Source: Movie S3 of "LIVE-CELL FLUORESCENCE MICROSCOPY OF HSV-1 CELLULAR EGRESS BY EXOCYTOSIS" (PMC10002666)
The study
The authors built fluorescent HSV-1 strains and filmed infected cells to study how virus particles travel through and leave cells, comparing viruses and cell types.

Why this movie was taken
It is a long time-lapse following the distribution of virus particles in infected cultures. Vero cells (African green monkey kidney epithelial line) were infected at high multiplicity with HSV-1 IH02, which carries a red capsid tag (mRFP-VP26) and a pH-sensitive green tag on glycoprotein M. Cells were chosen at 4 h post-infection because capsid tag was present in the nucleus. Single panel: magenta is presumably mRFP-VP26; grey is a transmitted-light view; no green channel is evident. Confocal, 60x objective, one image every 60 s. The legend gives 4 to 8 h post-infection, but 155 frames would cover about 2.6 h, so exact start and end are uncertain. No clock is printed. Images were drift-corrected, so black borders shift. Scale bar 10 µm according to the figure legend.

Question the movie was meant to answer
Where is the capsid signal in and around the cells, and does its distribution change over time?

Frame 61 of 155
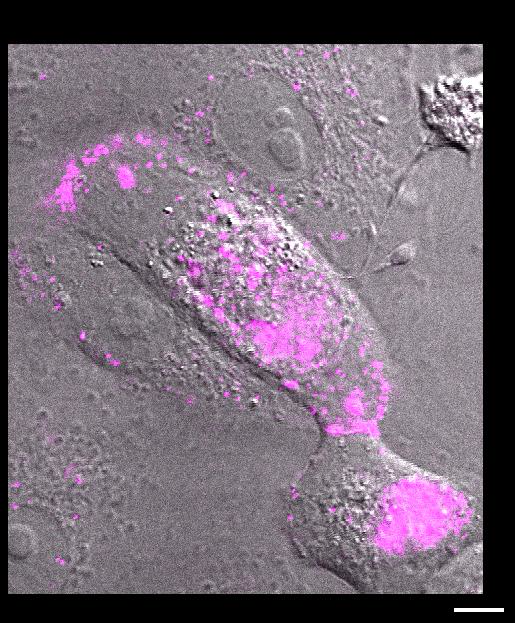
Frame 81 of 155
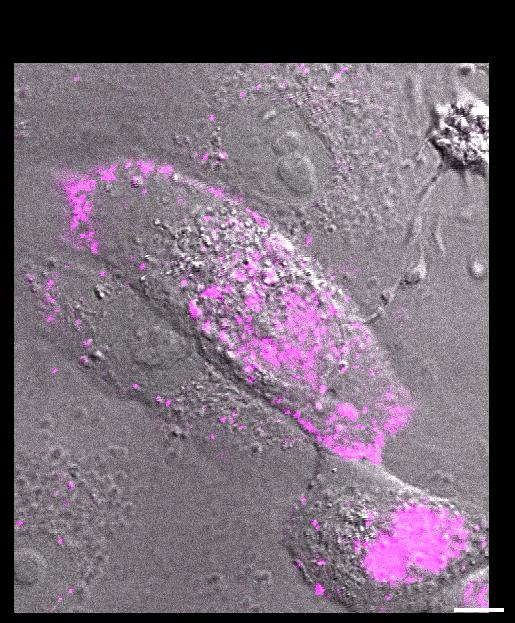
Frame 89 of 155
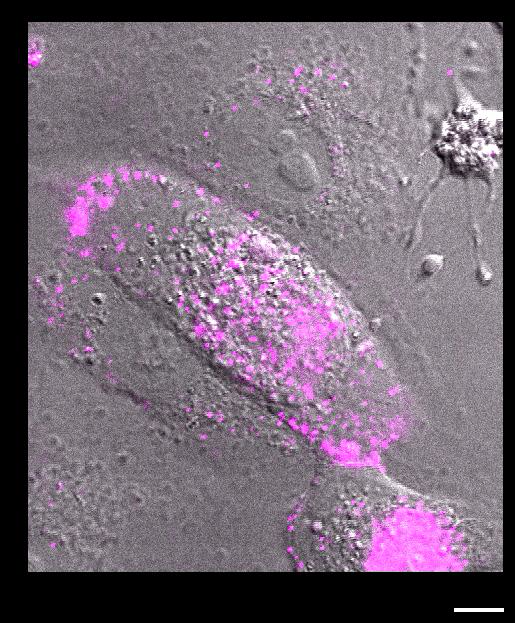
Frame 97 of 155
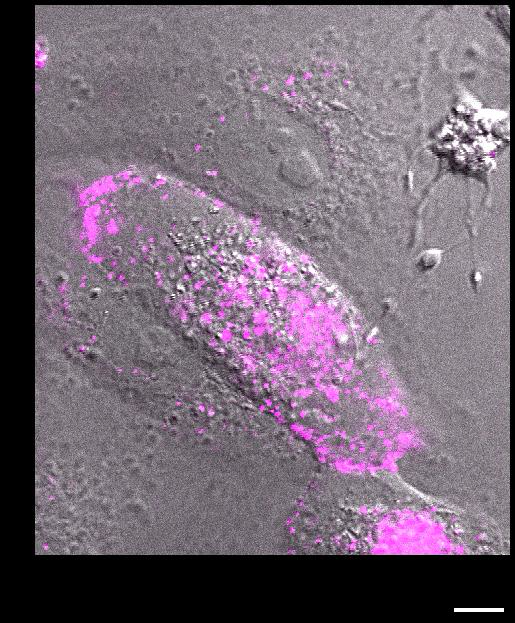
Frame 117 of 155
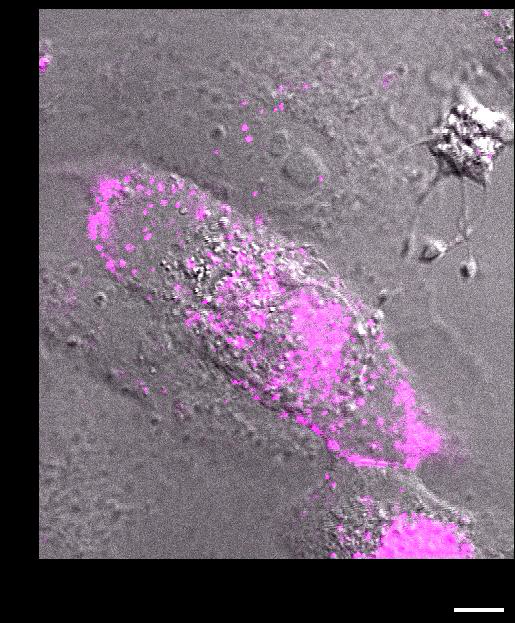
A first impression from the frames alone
Large VP26 clusters appear and vanish just behind the membrane within minutes. Seen: clusters a few micrometres across sit a short distance behind the lined membrane at frames 53, 61-62 and 81 (junction side), 58 and 61 (far edge), 111 (between the vesicles and the far edge) and 128 (behind the tip). They are gone or reshaped in the next sampled frames. At 61-62 the cluster behind the band gives way to a rounded mass touching it. Known: HSV-1 egress is usually described as single virions or small carriers. Inference: these could be multi-virion carriers delivered in bulk, or the reverse, with virus-coated surface membrane folding inward as dorsal ruffles or macropinosomes. Reuptake would mean the peripheral deposit is partly recycled rather than only fed from inside.

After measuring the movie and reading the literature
Large virus clumps appear behind the cell edge
In one herpes-infected cell, clumps of tagged virus several micrometres wide come and go behind the cell edge within one to a few minutes; in one of seven episodes on the far side a clump seems to break off the edge deposit and move inward, but the movie cannot show how, or whether it is inside the cell or on its surface.

What cannot be tested comes first: this movie has one plane, one fluorescent colour and 60 s steps, so it cannot say whether a cluster is inside the cell, on its surface, or crossing focus. Cause and mechanism are untested.

As HSV-1 leaves a Vero cell, capsid signal builds up at the far rim and at the junction with the next cell. The paper explains this as the slow sum of single-particle exocytosis and shows stills 40 minutes apart. Between those stills, in this one cell, masses several micrometres wide come and go behind the edge.

In the far lamella, compact blobs of at least 13 um2 occur in 12 of 155 frames, about seven episodes. Five last one frame; one (68-70) follows a focus jump. Only one of seven, at 109-114, has a visible origin: a lobe on the rim at 110, then a free 6 um cluster 10 um further in at 111, still compact at 112, dispersed by 115. Interior signal rises by 62k as the rim loses 54k. But the lobe had just raised the rim by 41k, pixels clip, and at 61 a 47k blob appeared while the rim rose. The 10 um step was joined by eye, beyond the linker's limit.

Scattering the same puncta at random predicts about 1 of 115 frames beyond the 1% level; 8 to 14 were seen. Frame 111 passes only the looser version and 114 neither. Of 96 large detections, 27 linked to the next frame, 12 inward and 15 not, so there is no net direction. At the junction, two masses appear to merge with the band (61-65, 74-75), by eye only. DIC sharpness is steady through 57-62 and 109-114, which excludes whole-field focus change but not local height change. DIC texture was raised in one of five clusters, and no ruffle or vacuole was seen.

None of three other movies shows a free cluster leaving the rim; S4 shows reshaping, S1 mostly fixed puncta, S2 was not analysed.

The paper reports none of this. The nearest opened work is bulk release of cytomegalovirus from multiviral bodies, outward and proven with a pH sensor. What remains as new is brief multi-particle clusters behind an HSV-1 deposit, and one apparent inward detachment. The observation stands; coherent movement is likelier than not (about 0.55), detachment and inward movement less so (0.3). Fast z-stacks with the existing gM-pHluorin and an acid quench would decide.

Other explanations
1) Local height change or focal crossing of a stable dorsal or ventral cluster, about 0.3. For: most episodes last one frame; rim signal is thin in z (82); 68-70 follows a focus jump. Against: DIC sharpness steady at 57-62 and 109-114, which excludes only whole-field changes.
2) Independent particles converging or overlapping, about 0.15. Against: random placement predicts about 1 of 115 frames, 8-14 seen. For: real tracks are not random in space, and 114 passes neither version.
3) Bulk delivery outward (a sub-reading of coherent movement), about 0.1. For: masses meet the band at 62-63 and 75. Against: no pHluorin channel; the authors state they never saw bulk release; the clearest event runs inward.
4) Dorsal ruffle, macropinosome or reuptake (also a sub-reading), about 0.2. For: plausible speed; DIC texture above range at 111 (18.2 against 11.7-16.9). Against: normal at 58, 61, 112 and 114; no ruffle crest or vacuole seen.
5) Drift, splices, duplicates: none found at the main events.
6) mRFP-VP26 aggregates instead of virions: untested.

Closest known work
Nearest opened: PMC9352052 (by keyword), HCMV multiviral bodies that move to the membrane and release virions in bulk. Same: micrometre-scale virus groups and edge deposits. Differs: HCMV, fibroblasts, outward, proven with pH sensor and CLEM. Left as new: minute-scale coming and going of capsid clusters behind an HSV-1 edge deposit, with one apparent inward detachment.
PMC10002666 and PMC10883806 (opened): same movie, gradual accumulation only.
PMC11265375 (by keyword): gE retrieval from the plasma membrane in neuronal cells; glycoprotein, not capsid clusters.
PMC12716837 (by keyword): parental HSV-1 shows individual envelopment; capsid clusters are juxtanuclear in mutants, fixed cells.
PMC4256261, PMC4959669, PMC5481797: not opened, search results only.

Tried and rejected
Blob count in polygons: far polygon catches rim signal in early frames; left-neighbour control contaminated. Hand-picked p values (0.0025-0.037 for the chosen cluster frames, 0.74 for frame 45) replaced by the whole-movie count. Linking: 27 of 96 linked, no net direction. DIC texture: 1 of 5 above range, inconclusive. Signal budget: fits 110-111, contradicted at 61. S2 not analysed. Seven literature searches of open titles and abstracts found no report of detaching HSV-1 clusters; that is a limited search.

